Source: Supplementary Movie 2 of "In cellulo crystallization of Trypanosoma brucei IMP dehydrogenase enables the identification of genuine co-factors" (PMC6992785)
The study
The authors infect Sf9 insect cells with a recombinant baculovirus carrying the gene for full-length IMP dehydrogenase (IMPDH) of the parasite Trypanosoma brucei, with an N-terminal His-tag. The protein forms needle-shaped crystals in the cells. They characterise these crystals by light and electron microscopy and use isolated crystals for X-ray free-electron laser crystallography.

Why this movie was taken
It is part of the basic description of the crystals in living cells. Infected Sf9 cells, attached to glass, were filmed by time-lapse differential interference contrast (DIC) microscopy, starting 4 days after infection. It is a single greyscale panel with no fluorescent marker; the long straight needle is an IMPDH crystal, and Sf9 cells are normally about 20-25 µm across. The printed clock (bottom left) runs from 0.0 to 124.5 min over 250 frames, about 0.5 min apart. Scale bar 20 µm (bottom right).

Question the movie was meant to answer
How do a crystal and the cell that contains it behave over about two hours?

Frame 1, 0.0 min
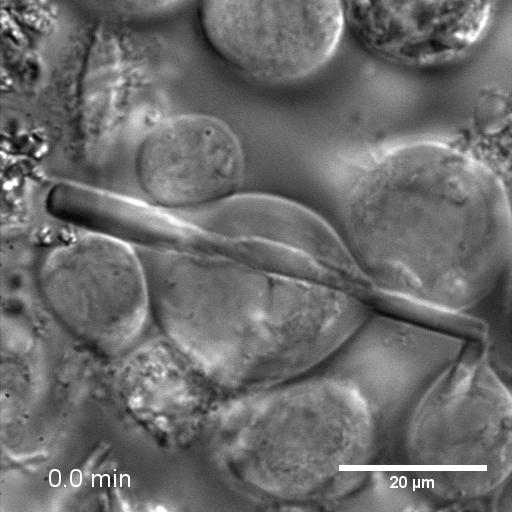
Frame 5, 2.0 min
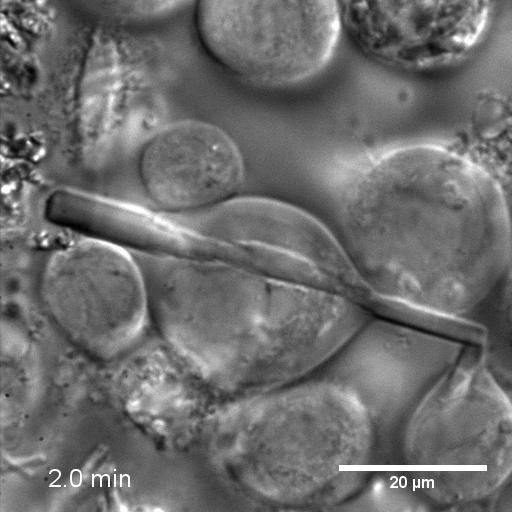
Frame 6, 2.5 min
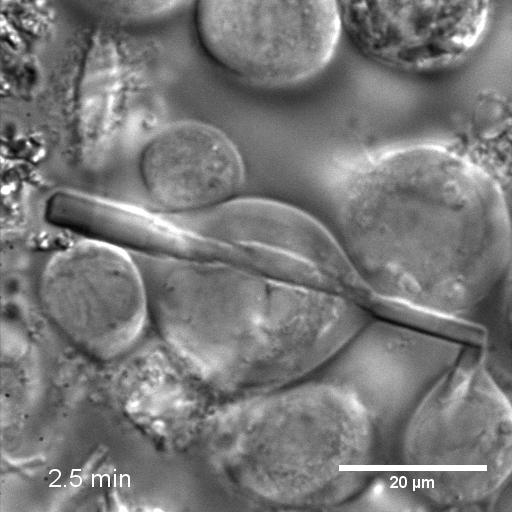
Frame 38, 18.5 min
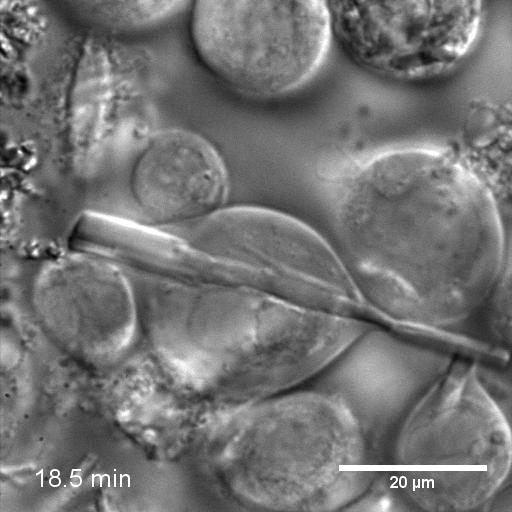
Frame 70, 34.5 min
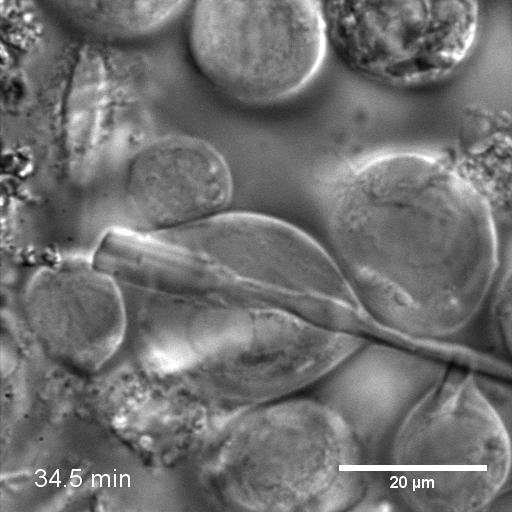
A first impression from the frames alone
The crystal slides lengthwise through its cell by about 10 µm as one rod. The blunt end moves inward while the thickness step beyond the exit moves outward by a similar amount, so this is transport rather than growth at one end. The host body stays in place and the neighbour's neck does not travel. Inference: unequal membrane or cortex tension at the two ends, or motors, drives the rod one way for over 40 min. An apparent tip advance like this could be mistaken for crystal growth in other movies.

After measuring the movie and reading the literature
A crystal needle slides lengthwise through its cell
In one insect cell, a protein crystal longer than the cell slid lengthwise for about 45 minutes, thick end inward and thin end outward, without measurable lengthening while both ends were visible, before it stalled, bent and snapped; what drove it was not tested.

The driver of this motion was not tested: there is no membrane label, no change of tension, no inhibitor and only one needle. What is seen is the motion.

The needle is far longer than the cell that holds it, so both ends stick out. After field drift is removed, its thick blunt end moves into the cell by about 10 µm between frames 6 and 93. Three ledges inside the needle move 8.9 to 9.8 µm the same way, and the step beyond the exit moves outward 6.6 µm from frame 27 to 90 while the blunt end moves 7.9. A kymograph shows parallel slanted streaks within the needle and upright ones outside. The neighbour's neck and the top cell stay within about 0.3 µm; the host outline shifts 1.6 to 2.1 µm the same way, so relative to its host the needle slides about 8 µm. While both tips are in view (frames 6-33), length stays at 60.7-61.1 µm although the blunt end has moved 3.5 µm. This is transport, not one-ended growth.

Three results limit 'as one rod, 10 µm'. Some marks lag by about 1.3 µm, and one spacing shrinks by 1.6 µm, perhaps by tilt. From about frame 60 the two halves turn in opposite senses and a kink develops (noisy outer fits); the slide slows from 0.2-0.4 to 0.07 µm/min, and the needle breaks between frames 112 and 113. And Supplementary Fig. 1a labels this needle 41 µm, which would make the slide about 6.8 µm.

As for cause, the host rounds up within about a frame of the break and the outer part ends up inside it, so membrane and cortex were pressing on that end. A sheath under equal tension would push harder on the thicker end, about 1.6 times wider, and this needle goes thin end first: 1 of 1, which chance would give half the time. Motors or a pull on the unseen far tip remain possible, and a doubling of speed at frames 27-39 is unexplained.

No other movie repeats it cleanly. In Movie 1 a junction also shifts outward, by 2 to 4 µm, while the tip advances about 7 µm, so part of that advance may be a shift. The authors' growth figures there span both ends and are not undermined.

The paper shows this cell at 13 and 43 min, where the shift is visible, but describes only rotation and breakage. Its legend calls this movie number 3, so files or legends appear swapped. I found no report of such sliding, but the most relevant earlier paper could not be opened.

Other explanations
1. Growth at the far tip with dissolution at the blunt end: rejected as main cause, since internal ledges move with the ends. <3%. Far-tip growth after frame 36, in addition to sliding, is untestable.
2. Stage drift, focus or field motion: measured and removed; the neck and top cell stay within about 0.3 µm. <2%.
3. Tilt or rotation: the authors describe rotation about the long axis, and the blunt face does change its look, but rotation gives no axial shift, and foreshortening would move both ends inward. It may explain the 0.6-1.6 µm spacing losses. As sole cause <5%.
4. Motor or actomyosin transport: not excluded; no inhibitor or cytoskeletal label. About 20%.
5. External pull or push (right-hand cell, left cell, debris string, unseen contact at the far tip): the left cell touches the blunt end late; the neighbour's neck does not move. About 20%.
6. Release of a neighbour contact at frames 27-39: could explain the faster interval only.

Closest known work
PMC6992785 (source, opened): nearest. Same cell; reports rotation and breakage. Left as new: the measured axial translation, with length conserved, and the stall and kink before the break.
PMC4711630 (Schönherr 2015, real-time in-cell crystallization; attempted, not available): closest by title; whether it describes crystal movement is unknown.
PMC11961387 (FEBS Open Bio 2025 protocol, opened): Sf9/High Five crystal pipeline; matched passages contain nothing on crystal movement in cells.
PMC6549298 (asbestos fibres in live macrophages, opened): long rigid fibre, but taken up from outside; no match for sliding words.
PMC10894269 (InCellCryst, abstract opening only): a method.
PMC9407364 (bacteria extruding tubes from vesicles, abstract opening only): similar rod-in-tube geometry, driven by swimming.

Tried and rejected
A first drift estimate included windows containing the burnt-in scale bar, which gave false stillness for the neighbour's neck; it was replaced by five clean regions. The correlation tracker on the far tip slipped (1.1 µm by frame 24, against 1.8 µm for the blunt end) and was replaced by an edge detector. The 'right cell ridge' track was discarded as needle-contaminated. Uniform drift, one-ended growth and pure rotation were rejected as sole causes. Searches for rods in tense vesicles and for moving intracellular crystals gave nothing closer.

